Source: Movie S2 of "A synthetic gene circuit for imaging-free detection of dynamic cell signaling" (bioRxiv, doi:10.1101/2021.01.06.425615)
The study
The authors design a gene circuit intended to report on the past dynamics of Erk signalling from a single fluorescence measurement, and test it in cultured NIH3T3 mouse fibroblasts.

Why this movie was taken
To follow Erk activity directly in single cells left in an unchanging medium for a long time. The cells express ErkKTR-iRFP (greyscale), a kinase translocation reporter: it is exported from the nucleus when Erk is active, so a nucleus darker than the cytoplasm means high Erk activity and a nucleus brighter than the cytoplasm means low activity. Overall brightness also depends on how much reporter each cell makes. Left panel: growth medium with 10% serum. Right panel: medium without growth factors (GF-free), to which cells were switched immediately before imaging. 20X air objective, one frame every 3 min for about 23 h; the clock at lower left runs from 0 to 1395 min. No scale bar is given.

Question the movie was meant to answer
How does Erk activity in individual cells behave over time in each constant medium, and does it differ between cells or between the two media?

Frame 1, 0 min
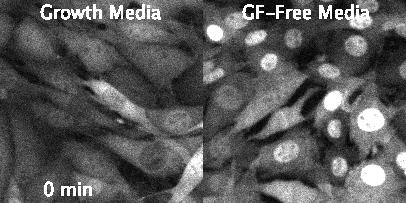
These are NIH3T3 fibroblasts, packed nearly edge to edge, each carrying a sensor for its own Erk activity. Serum growth factors normally activate receptors that signal through Ras, Raf and MEK to Erk. Active Erk phosphorylates the KTR, weakening its nuclear import and favouring export; phosphatases reverse this, so the reporter follows Erk within minutes. The experiment asks whether a constant medium gives constant Erk activity, or whether individual cells fluctuate or pulse.

The two populations already differ. In GF-free medium most cells hold ErkKTR in the nucleus, some so strongly that the signal saturates, with probable nucleoli left as dark holes, so Erk is low in most of them. The switch was made just before imaging, so Erk has probably been shut off quickly by phosphatases once receptor input stopped. A few spindle-shaped neighbours show little nuclear contrast. Intermediate activity or a slower decline would explain this, but so would mitosis, when a dismantled nucleus cannot hold the reporter.

In serum, most cells spread the reporter almost evenly between nucleus and cytoplasm, which fits intermediate Erk activity. One cell has a clearly depleted nucleus, hence high Erk, while a close neighbour's nucleus is slightly enriched. Cells sharing one medium therefore differ, but a single frame cannot tell stable differences from pulses caught at different phases.

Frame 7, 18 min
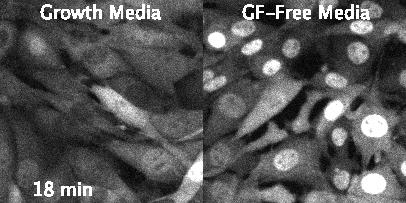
Fibroblasts in constant serum are firing brief Erk pulses out of step with one another, so at least part of the earlier cell-to-cell difference was timing. One cell near the upper left exports ErkKTR from its nucleus by 3 min, stays depleted at 6 min, evens out by about 12 min and is nuclear-enriched by 18 min: on within one frame, off more slowly. The cell that began depleted has refilled its nucleus, ending its own pulse, while a cell at the left edge now has a dark nucleus. With no change in medium, the trigger probably arises locally, from receptor-Ras-Raf fluctuations or ligand shed by neighbours, and negative feedback plus phosphatases would end each pulse.

In GF-free medium, a small spindle-shaped cell is dividing, so its even reporter says little about Erk. It has a brighter central zone at 3 min, pinches at 9 min and is two bodies by 12 min; these draw apart, opening a gap, and neither shows a nucleus yet. A cell at the bottom edge probably cleaves at 9-15 min too. The large spindle cell beside the gap shows a faintly darker nucleus at 9-12 min, which Erk activity or early mitotic kinases could cause. Most other nuclei stay loaded, so Erk remains low.

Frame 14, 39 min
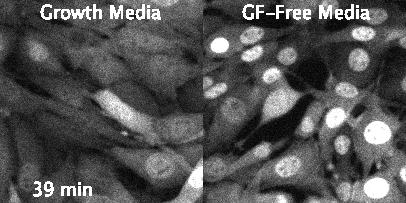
The two daughters of the first GF-free division are rebuilding their nuclei. Both small spindle-shaped cells beside the widening gap were evenly filled at 18 min; ErkKTR begins to gather in each at about 30-33 min, roughly 20 min after they split, and is clearly enriched by 39 min. Import probably resumes once envelope and pores reform, and low Erk then lets the reporter stay. Their late loading is therefore poor evidence that Erk declined slowly after the switch. Most neighbours stay nuclear-loaded throughout. The large spindle cell instead withdraws its long tail and draws into a compact body, with no clear nuclear boundary. Mitotic rounding fits best, as its neighbour has just divided, though actomyosin contraction after serum loss is possible; its thicker body makes its Erk state hard to read.

In serum, pulsing continues. A cell in the upper centre depletes its nucleus at 21-24 min and evens out by 30 min, while the left-edge cell loses its dark nucleus. A lower-right cell becomes modestly nuclear-enriched from about 33 min, so its Erk is falling without any change in medium.

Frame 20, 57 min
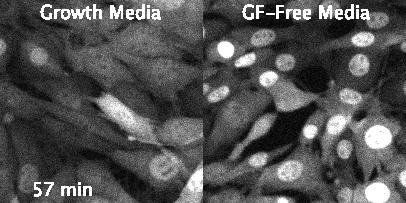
Erk is climbing partway back in two cells without growth factors, so low Erk is not a fixed state there. A large dim fibroblast left of the gap keeps its nucleus enriched until 48 min, then evens out by 57 min. To the gap's right, a formerly saturated nucleus dims from 48 min as its cytoplasm brightens. Residual receptor-Ras activity or cell-derived ligand could drive both. The daughter cell between that nucleus and the gap instead loads its own nucleus further, so its Erk is low.

The compact spindle cell divides. A brighter zone fills its centre at 45 min, the body pinches at 48 min and two bodies are separate by 51 min, then spread apart. Its earlier tail withdrawal and loss of nuclear boundary were therefore mitotic rounding. Two cells in this medium have now finished dividing, probably because they were committed to mitosis before serum was removed.

In serum, activity still varies out of phase: an upper cell's nucleus becomes enriched around 45-51 min and evens out by 57 min, while the upper-left and lower-right nuclei stay enriched.

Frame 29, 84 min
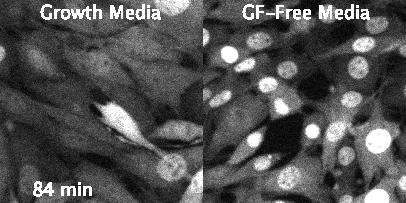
The daughters of the second GF-free division are rebuilding their nuclei, on the same schedule as the first pair. Both stay evenly filled with ErkKTR until about 66 min, then concentrate it in a compact nucleus together, some 20 min after splitting: faintly at 72 min, clearly by 78 and strongly by 84. The upper nucleus is small and lobed, as nuclei often are soon after mitosis. Import probably resumes once the envelope and pores have reformed, and low Erk then lets the reporter accumulate. The earlier lack of nuclear contrast therefore need not have meant intermediate Erk; mitotic kinases such as CDK1 may also affect KTRs. Synchronous Erk shutdown in sisters could contribute.

In serum, the bright spindle cell develops a darker nucleus around 72-78 min that evens out by 84, consistent with a brief Erk pulse. The upper-left nucleus gradually loses its enrichment as Erk rises, while an upper-central nucleus becomes mildly enriched by 75-78 min, so these cells remain out of step.

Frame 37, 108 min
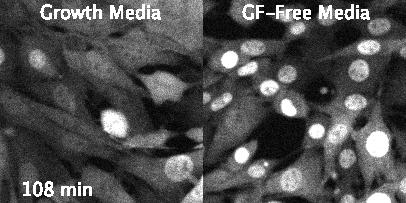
A fibroblast in serum is completing cytokinesis: its single body at 84 min pinches at a central furrow by 87 min, probably through an actomyosin ring, and has become two lobes by 93 min. These move apart, still joined by a thin bridge. ErkKTR fills both without nuclear contrast, so Erk cannot yet be read. The bright spindle cell withdraws its tail and rounds up, possibly entering mitosis, and an upper-right neighbour also contracts.

At the top, a strongly loaded serum nucleus loses its reporter between about 99 and 108 min while its cytoplasm brightens. Rapid Erk activation would drive this export, though nuclear envelope breakdown could also release the reporter. The upper-left cell instead reloads its nucleus by 105–108 min, so its Erk is falling.

Without growth factors, most cells keep Erk low, and both presumed daughters load their nuclei further, the upper one enlarging. The large dim fibroblast stays nearly even, so intermediate Erk persists there.

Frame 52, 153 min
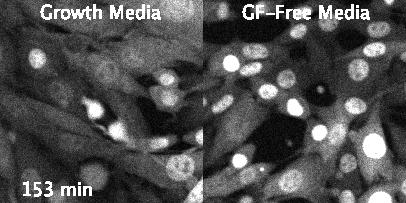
Three serum-fed fibroblast pairs are now at successive stages of division, and the upper-right pair shows the same delayed nuclear loading as the earlier GF-free daughters. Its rounded parent splits between 114 and 123 min; both daughters stay evenly filled until about 138, then load ErkKTR together by 144–153. Shared timing suggests rebuilt nuclei resuming import, with Erk low enough to permit retention. The bright rounded cell divides between 123 and 132 min, confirming mitotic entry, but its saturated daughters hide their Erk state. A daughter of the previous division loads its nucleus from about 132 min. A bottom cell rounds up, possibly to divide next.

The top serum nucleus, slightly dark at 114 min, is reloaded by 123 without dividing. This favours a brief Erk pulse over envelope breakdown for its earlier loss.

Without growth factors, most nuclei stay loaded, but two cells flanking the gap lose nuclear contrast by 132–153 min as their cytoplasm brightens: partial Erk reactivation, probably from residual or cell-derived input.

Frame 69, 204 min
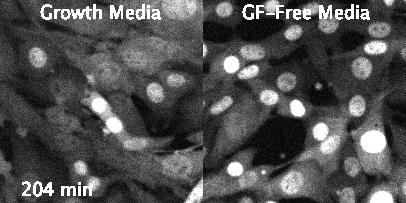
Mitosis in serum is again followed by a low-Erk phase. The rounded bottom cell has divided by 162 min; its daughters stay evenly filled until about 186, then load ErkKTR into compact nuclei by 195-204. This repeats the delay seen in earlier pairs. The bright daughters respread with ragged protrusions around 180 min, and as their cytoplasm becomes less saturated, enriched nuclei emerge from 186, so their Erk now reads as low. The upper-right sisters remain nuclear-loaded, so their retention outlasts nuclear rebuilding and more likely reflects genuinely low Erk.

Non-dividing neighbours still change activity: the upper-left nucleus loses about a third of its signal between 156 and 162 min yet stays above its cytoplasm, and recovers by 171, fitting a short, partial Erk burst that feedback and phosphatases quickly end. The lower-right nucleus, loaded until 180, loses much of its enrichment from 186 as Erk rises.

Without growth factors, most cells stay low. Right of the gap, the partly reactivated cell reloads its nucleus by 195-204, so its Erk rise was temporary; the large dim fibroblast stays nearly even.

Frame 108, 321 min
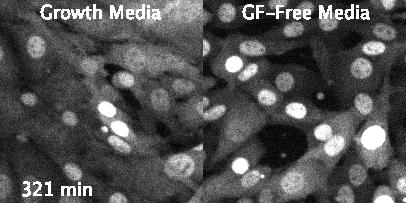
Sister fibroblasts in serum are now losing their shared post-mitotic quiet phase separately. In the upper-right pair, one nucleus loses most of its enrichment by 243 min but its sister not until about 300, so Erk reactivation is set within each cell rather than by division or medium alone. Both are weakly enriched by 321. The bottom sisters stay loaded throughout, prolonging their low-Erk state.

Pulses also recur in one cell: the top nucleus evens out around 243, reloads strongly by 282–300 and empties again by 321, as expected if negative feedback ends each burst and then recovers. The large lower-right cell swings the opposite way, loading its nucleus from 282 as Erk falls.

Division continues: an upper-central cell compacts by 282 and splits by 300, and one daughter already has a loaded nucleus at 321. Two small, loaded nuclei at the left probably mark another division.

Without growth factors, Erk stays low in most cells, and the large dim fibroblast remains nearly even.

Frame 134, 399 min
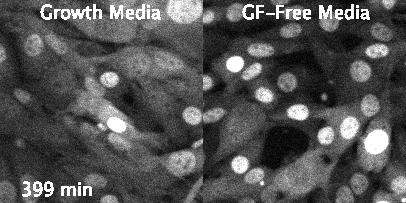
Serum-fed fibroblasts keep firing separate Erk pulses, and one of the bright sisters has just started one alone. Its nucleus dims only briefly at 378 min, recovers and stays bright to 390, then by 393 has spilled its ErkKTR into a brightening cytoplasm and is still empty at 399, while its sister stays loaded. More than four hours after division, the trigger is therefore probably local, such as a receptor-Ras fluctuation; the short first dip could be one that failed to ignite a full pulse. The elongated neighbour below loses its enrichment gradually from about 348, as Erk rises more slowly.

Pulses also repeat within single cells. One upper-right nucleus evens out at 360, reloads by 372-387 and empties again by 399, while its presumed sister is still loaded at 360. The large top cell reloads, empties at 372 and is strongly loaded by 399; the upper-left cell loses and regains enrichment over 348-399. Negative feedback followed by recovery would explain these cycles.

Without growth factors, most nuclei stay loaded. The large bottom cell instead slowly loses nuclear contrast by 387-399. Partial Erk reactivation from residual or cell-derived input could do this, but so could the approach to mitosis, since an earlier cell here also lost its nuclear boundary before dividing.

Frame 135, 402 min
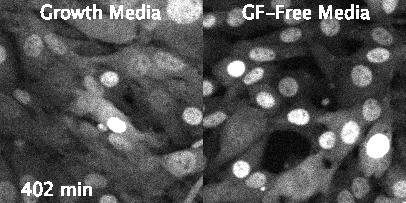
Erk activity does not visibly change in either population over these 3 min. The GF-free cells all shift together by the same amount, which is a movement of the field rather than migration. Their nuclei keep the same ErkKTR loading relative to their cytoplasm, so Erk stays low in most of them. The large dim fibroblast and the large bottom cell still lack clear nuclear contrast, so whatever holds the reporter even in them, intermediate Erk or, in the bottom cell, a possible approach to mitosis, persists without involving their neighbours.

In serum, the bright sister that had just begun its pulse keeps its reporter spread through a bright cytoplasm, while the other sister's nucleus stays saturated. Erk therefore remains active in one and low in the other. The reporter can respond within a frame or two, so this steadiness suggests that kinase and phosphatase activities are briefly near balance in most cells, with no shared signal acting on the whole population.

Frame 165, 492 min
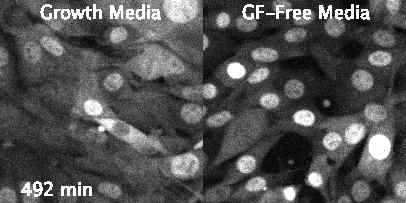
A fibroblast is dividing without growth factors: the large bottom cell whose nucleus had faded. It contracts by 417 min, bends and pinches at about 432 and is two bodies by 438. Both daughters stay evenly filled until about 447, begin loading nuclei by 456-462 and have compact, bright ones by 477-492, repeating the post-mitotic sequence. The approach to mitosis therefore probably explains at least the last part of its fading. More than seven hours after the switch, a cell already committed to the cycle can probably still finish without fresh serum. Most neighbours keep Erk low, and the large dim fibroblast stays nearly even.

In serum, the bright sisters pulse independently. The first reloads between 411 and 426 min, ending its burst, and stays low. The second abruptly loses its nuclear contrast by 447, reloads by 462-480, then shows a truly dark nucleus at 492: two activations about 45 min apart, as excitable Ras-Erk signalling with feedback recovery could produce.

A top-centre cell also compacts and appears to split by 432; a loaded nucleus emerges there by 477-492.

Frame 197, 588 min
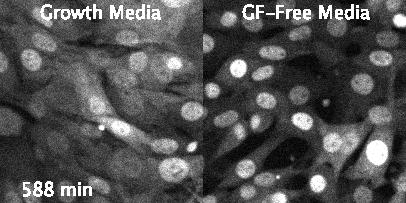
The large dim fibroblast without growth factors has now divided. It compacts by 507-540 min, is two bodies by 555, and both daughters form loaded nuclei by 588. My earlier reading of its evenness as persistent intermediate Erk is therefore less secure: G2/M kinases such as CDK1 may have contributed. However, roughly eight hours of evenness is too long for a normal mitosis, so some real Erk activity remains plausible. Right of the gap, one nucleus loses most of its contrast by 540-573 while its neighbour stays loaded, suggesting another local, partial Erk reactivation. Most other cells stay low.

In serum, the bright sisters remain uncoupled. The second holds its nucleus dark through 507, then is strongly loaded by 525, so Erk shuts off within 18 min. The first fires a series of short activations, its nucleus dimming at about 498, again at 534-552 and again at 585-588, and reloading between them: roughly 35-50 min apart, as a feedback-limited excitable pathway could give. The central round nucleus nearly disappears at 525 and returns by 540, another brief pulse. An upper-right cell cleaves by 507, with loaded daughter nuclei by 540.

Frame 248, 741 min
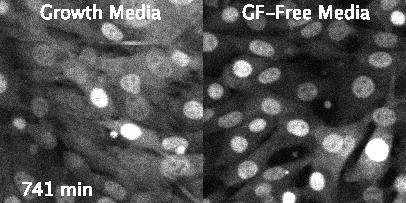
Both bright sisters in serum have returned to low Erk, though not together. The upper one ends its pulse first, packing ErkKTR into its nucleus by about 600 min, while the lower one has lost part, not all, of its nuclear contrast to a bright cytoplasm. The lower sister stays in this intermediate state until about 636, reloads by 648 and is saturated by 690; both are still loaded at 741. This longer quiet spell probably reflects lingering negative feedback or fewer receptor-Ras triggers.

Division continues beside them: a cell left of the upper sister rounds by 612 and splits at 618-621, and a small loaded nucleus appears there by 675. Other neighbours remain out of step: an upper-left nucleus is clearly loaded at 666-714 min but nearly even by 741, as Erk rises again, while the large lower-right nucleus loses its strong enrichment by 612 and stays only moderately loaded.

Without growth factors, the newest daughters respread and their compact nuclei become rounder while staying loaded, so Erk remains low well after nuclear rebuilding. Right of the gap, the faded nucleus regains some contrast by 741, suggesting its partial reactivation is subsiding. Most other nuclei barely change, which fits pulsing that depends largely on serum input.

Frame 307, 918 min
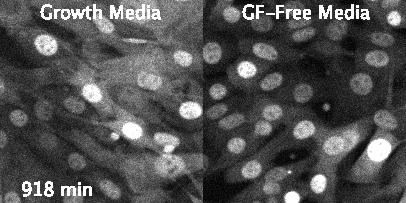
Serum-fed fibroblasts keep pulsing, but individual cells also move between pulsing and quiet spells. The upper-left cell, nearly even at 741 min, reloads its nucleus by 771, almost evens out at 801, is loaded again within 12 min by 813 and then accumulates ErkKTR until the nucleus is nearly saturated from about 855 to 918. Two Erk activations thus give way to a sustained low state, perhaps through lingering negative feedback or too little receptor-Ras input to trigger another burst. The top cell loses its nuclear contrast by about 777, stays even or slightly depleted until about 795 and regains it gradually by 918. A small nucleus beside the upper bright sister is loaded by 753 and fades from about 867. An upper-central nucleus also fades by 918 as its Erk rises. Both bright sisters stay nuclear-loaded throughout, extending their quiet spell.

Without growth factors, most nuclei remain loaded with no clear pulses and no new divisions. One lower nucleus left of the gap loses some contrast by 918, possibly a weak Erk rise. About fifteen hours on, persistently low Erk still fits a need for serum input to sustain frequent pulsing.

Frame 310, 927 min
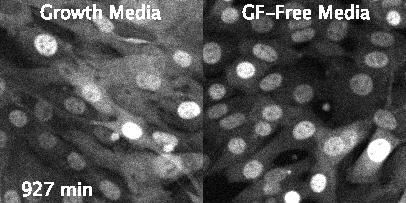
The upper bright sister in serum has ended its long quiet spell with a fresh Erk activation. Its nucleus, saturated at 918 min, is barely changed at 921, then fades clearly by 924 and further by 927, so about 15% of the nuclear signal goes within 9 min, a minimum because the starting nucleus was saturated. The cell body becomes relatively brighter around it, so ErkKTR is probably leaving the nucleus rather than being lost. The nucleus is still enriched, so export is incomplete. Active Erk would be phosphorylating the reporter faster than phosphatases can reverse it, perhaps after a receptor-Ras fluctuation crossed a threshold once earlier feedback had relaxed.

The sister below stays saturated and the large lower-right cell keeps the same moderate nuclear enrichment, so nearby activation has not visibly recruited either. That favours cell-specific triggers or sensitivity, although a local ligand could still act on responsive cells only.

Without growth factors, nuclear loading does not visibly change, so Erk stays low in most cells.

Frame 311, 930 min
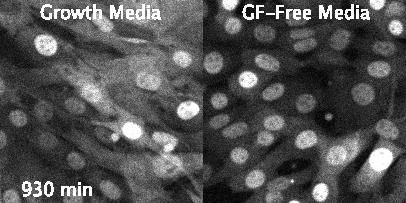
The Erk activation in the upper bright sister in serum has reached a plateau after about 9 min. Its nucleus stays dimmed in a bright cytoplasm, no further faded than 3 min ago, so ErkKTR export and import are probably already close to balance at a higher Erk level. The lower sister stays saturated and the large lower-right cell keeps its moderate nuclear contrast, so the activation still shows no visible spread and these cells remain independent.

Without growth factors, Erk activity does not visibly change. All the cells shift together by the same amount, as at 402 min, so this is a movement of the field and not migration. Their nuclei keep the same ErkKTR loading relative to cytoplasm, including the weakly contrasted pair right of the gap. If the movement disturbed the cells, it has produced no immediate shared Erk response, although 3 min is probably too short to exclude a delayed one.

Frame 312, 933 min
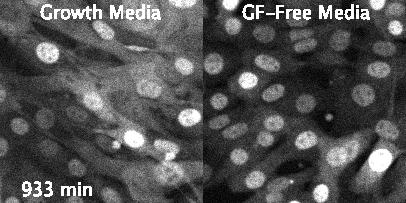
Most serum-fed fibroblasts hold their Erk state over these 3 min. All of them shift together by the same amount, so this is movement of the field rather than migration, and each cell has to be compared with itself. The upper bright sister's nucleus remains only modestly enriched above a bright cytoplasm and is no dimmer than before, perhaps slightly better defined. Its ErkKTR export has therefore probably levelled off, with Erk activity and phosphatases near balance; whether the pulse is ending cannot yet be told. The lower sister stays saturated, hence low in Erk, and the large lower-right cell keeps its weak contrast.

A dim cell left of the sisters may be starting its own activation: its nucleus fades toward its cytoplasm while similarly dim neighbours keep theirs, although one frame is weak evidence.

Without growth factors, nuclear loading is unchanged, so Erk stays low in most cells, with no visible delayed response to the field movement at 930.

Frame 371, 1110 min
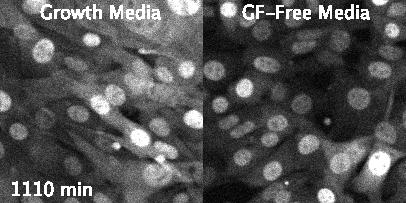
Serum-fed fibroblasts keep both pulsing and dividing. The upper bright sister is reloading its nucleus by 963 min, dims again at 1002-1011 in a second, shorter activation about 75 min after the first, and is nearly saturated by 1110. The dim cell to its left also regains nuclear contrast by 963, so its possible activation was brief at most. Near the top, two adjacent cells move in opposite directions: a small nucleus loads from about 993 to 1050, while its elongated neighbour fades by 1080 and loses all contrast by 1110, again favouring cell-specific control.

Between the bright sisters, a cell has become two bodies by 1020; the daughters separate and both have loaded nuclei by 1080, repeating the post-mitotic low-Erk phase. Above them, a compact cell at 1050 probably splits by 1080, with one loaded nucleus visible at 1110.

Without growth factors, one fibroblast left of centre probably dies. Its nucleus condenses at 1014-1020, the cell retracts by 1026 into a small round body with a bright crescent and a dark halo, and this remnant shrinks and fades by 1095-1110 without producing daughters. Apoptosis after long growth-factor withdrawal would fit. Its neighbours keep loaded nuclei meanwhile, so no prompt Erk response to the death is visible, and most other cells stay low.

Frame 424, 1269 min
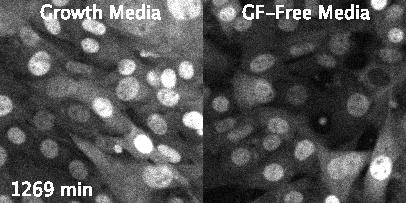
Without growth factors, a group of neighbouring fibroblasts has switched Erk on almost together, so the low state can break down locally without serum. All turn on within about 9 min: a left-edge nucleus starts to empty at 1179 and two dim elongated ones fade at 1182; by 1185 a saturated nucleus spills ErkKTR into its cell body, and a strongly loaded cell at the top edge and a dim round one do the same. Nuclei among and beyond them stay loaded and sharp, arguing against a focus change. The top-edge cell is partly reloaded by 1194-1215 and the dim ones recover more gradually, whereas the formerly saturated cell goes on to show a truly dark nucleus at 1230-1254. A shared local ligand would explain this. Apoptotic cells start Erk waves in epithelia (PMC11308913) and cells under apoptotic stress can release FGF2 (PMC8590049); a cell in this cluster had probably died, but more than two hours earlier, so that link is weak. A nucleus near the right edge, loaded until 1245, is dark by 1257-1269. Strong pulses therefore can occur in this medium, though late and rarely here.

In serum, several nuclei reload from 1137 and mostly stay loaded as Erk falls, while a left-central nucleus fades by 1269. Both bright sisters appear low throughout.

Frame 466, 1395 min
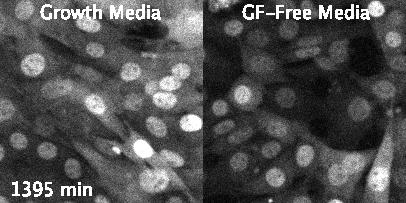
Erk pulses are now unmistakable in the GF-free medium, and one group fires in spatial order. The right-edge cell that was dark at 1269 evens out by about 1341 min and reloads by 1395; the large round nucleus beside it vanishes into its cytoplasm at 1305 and returns from about 1323; the spindle cell below, saturated through 1311, has a truly dark nucleus from about 1323 to 1353 and is enriched again by 1395. Ligand shed from cell to cell could relay this, but the onsets are about 50 and 15 min apart, so chance timing remains possible. Elsewhere, one left-central nucleus reloads by 1311 as two neighbours fade.

In serum, the upper bright sister activates repeatedly: its nucleus dims at about 1299-1317, partly recovers, dims further at 1326-1350, reloads by about 1360 and dims again at 1368-1389, while the lower stays saturated. An upper-central nucleus fades from 1332, is gone at 1353 and reappears by 1395. The large top-right cell loses nuclear contrast by 1332 as it retracts, which may reflect Erk activation or contraction.

Overall, neither constant medium holds Erk constant: serum sustains scattered pulses, while GF-free cells stay mostly low until late local bursts.

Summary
Serum growth factors drive receptor-Ras-Raf-MEK-Erk signalling. Active Erk sends ErkKTR out of the nucleus, and phosphatases and probably negative feedback let it return.

At 0 min most serum-fed fibroblasts spread the reporter evenly, suggesting intermediate Erk, while most GF-free cells had loaded nuclei, so Erk was already low soon after the switch. In serum, cells fired unsynchronised pulses from 3-18 min onward, often lasting roughly 10-45 min. Some cells alternated pulsing with quiet spells: the bright sisters pulsed separately at 393-639 min, were quiet until 918, and then the upper one fired again at 924, at 1002-1011 and repeatedly at 1299-1389.

GF-free cells mostly stayed low, with a few slow or partial reactivations, until neighbouring cells activated together at 1179-1188 min and another group at 1251-1353. One GF-free cell probably died at 1014-1110.

Fibroblasts divided in both media (serum from 84-108 min; GF-free by 12, 51, 438 and 555). Daughters typically loaded their nuclei some 20-40 min after splitting, then stayed low for varying times.

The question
Partly answered. Constant medium does not hold Erk constant. In serum, individual cells switch between higher and lower activity out of phase, shown best by the upper-left cell at 0-18 min, the bright sisters at 387-639, and the upper sister at 918-1011. Cells also differ in how long they stay quiet. Without growth factors, activity is lower and steadier for about 19.5 h (108, 402 and 927 min), but clear pulses appear at 1179-1395.

The media therefore differ mainly in how often cells pulse, and the difference narrows late. Mitosis is a confounder: several cells that seemed to hold intermediate Erk or to shut it off slowly without growth factors were dividing. One field per medium, saturated nuclei, divisions and the few cells traced prevent reliable pulse rates or proof that cell differences are stable.

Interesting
1. Late GF-free activations clustered in space: several neighbours turned on within about 9 min (1179-1188), and another group fired in sequence but with uneven delays of about 50 and 15 min (1251-1323). Confident of the clustering, less so of a relay. Shed EGFR ligand or signals from a dying cell could act, as in epithelia (PMC11308913), although the probable death here came over two hours before. Test with metalloprotease, EGFR or FGFR inhibitors, flowing medium to wash ligand away, and a death marker with spatial correlation across many fields.

2. Daughters shared a low-Erk phase but left it separately (upper-right sisters, about 243 and 300 min). Division might reset feedback or receptor availability, with later fluctuations separating sisters. Confident of the repeated nuclear loading, in both media; less sure of its cause, because nuclear rebuilding, and perhaps CDK1, affects the reporter. Test with a cell-cycle marker, a non-phosphorylatable KTR and an independent Erk FRET sensor.

3. The populations converge: among nuclei that stand out from their surroundings, the median nucleus-to-surround ratio rises in serum from about 1.4 at 0 min to 1.8 at 1395, while in GF-free medium it climbs to about 2.6 at 600-750 and falls to 1.9 after the 1179 burst. Serum factors may be used up or crowding may dampen signalling, as GF-free cells condition their medium. Moderate confidence, since nuclei that lose contrast escape such a count and overall reporter brightness drifts up in serum and down without it. Test by exchanging media and varying density, with every cell tracked by a nuclear marker.

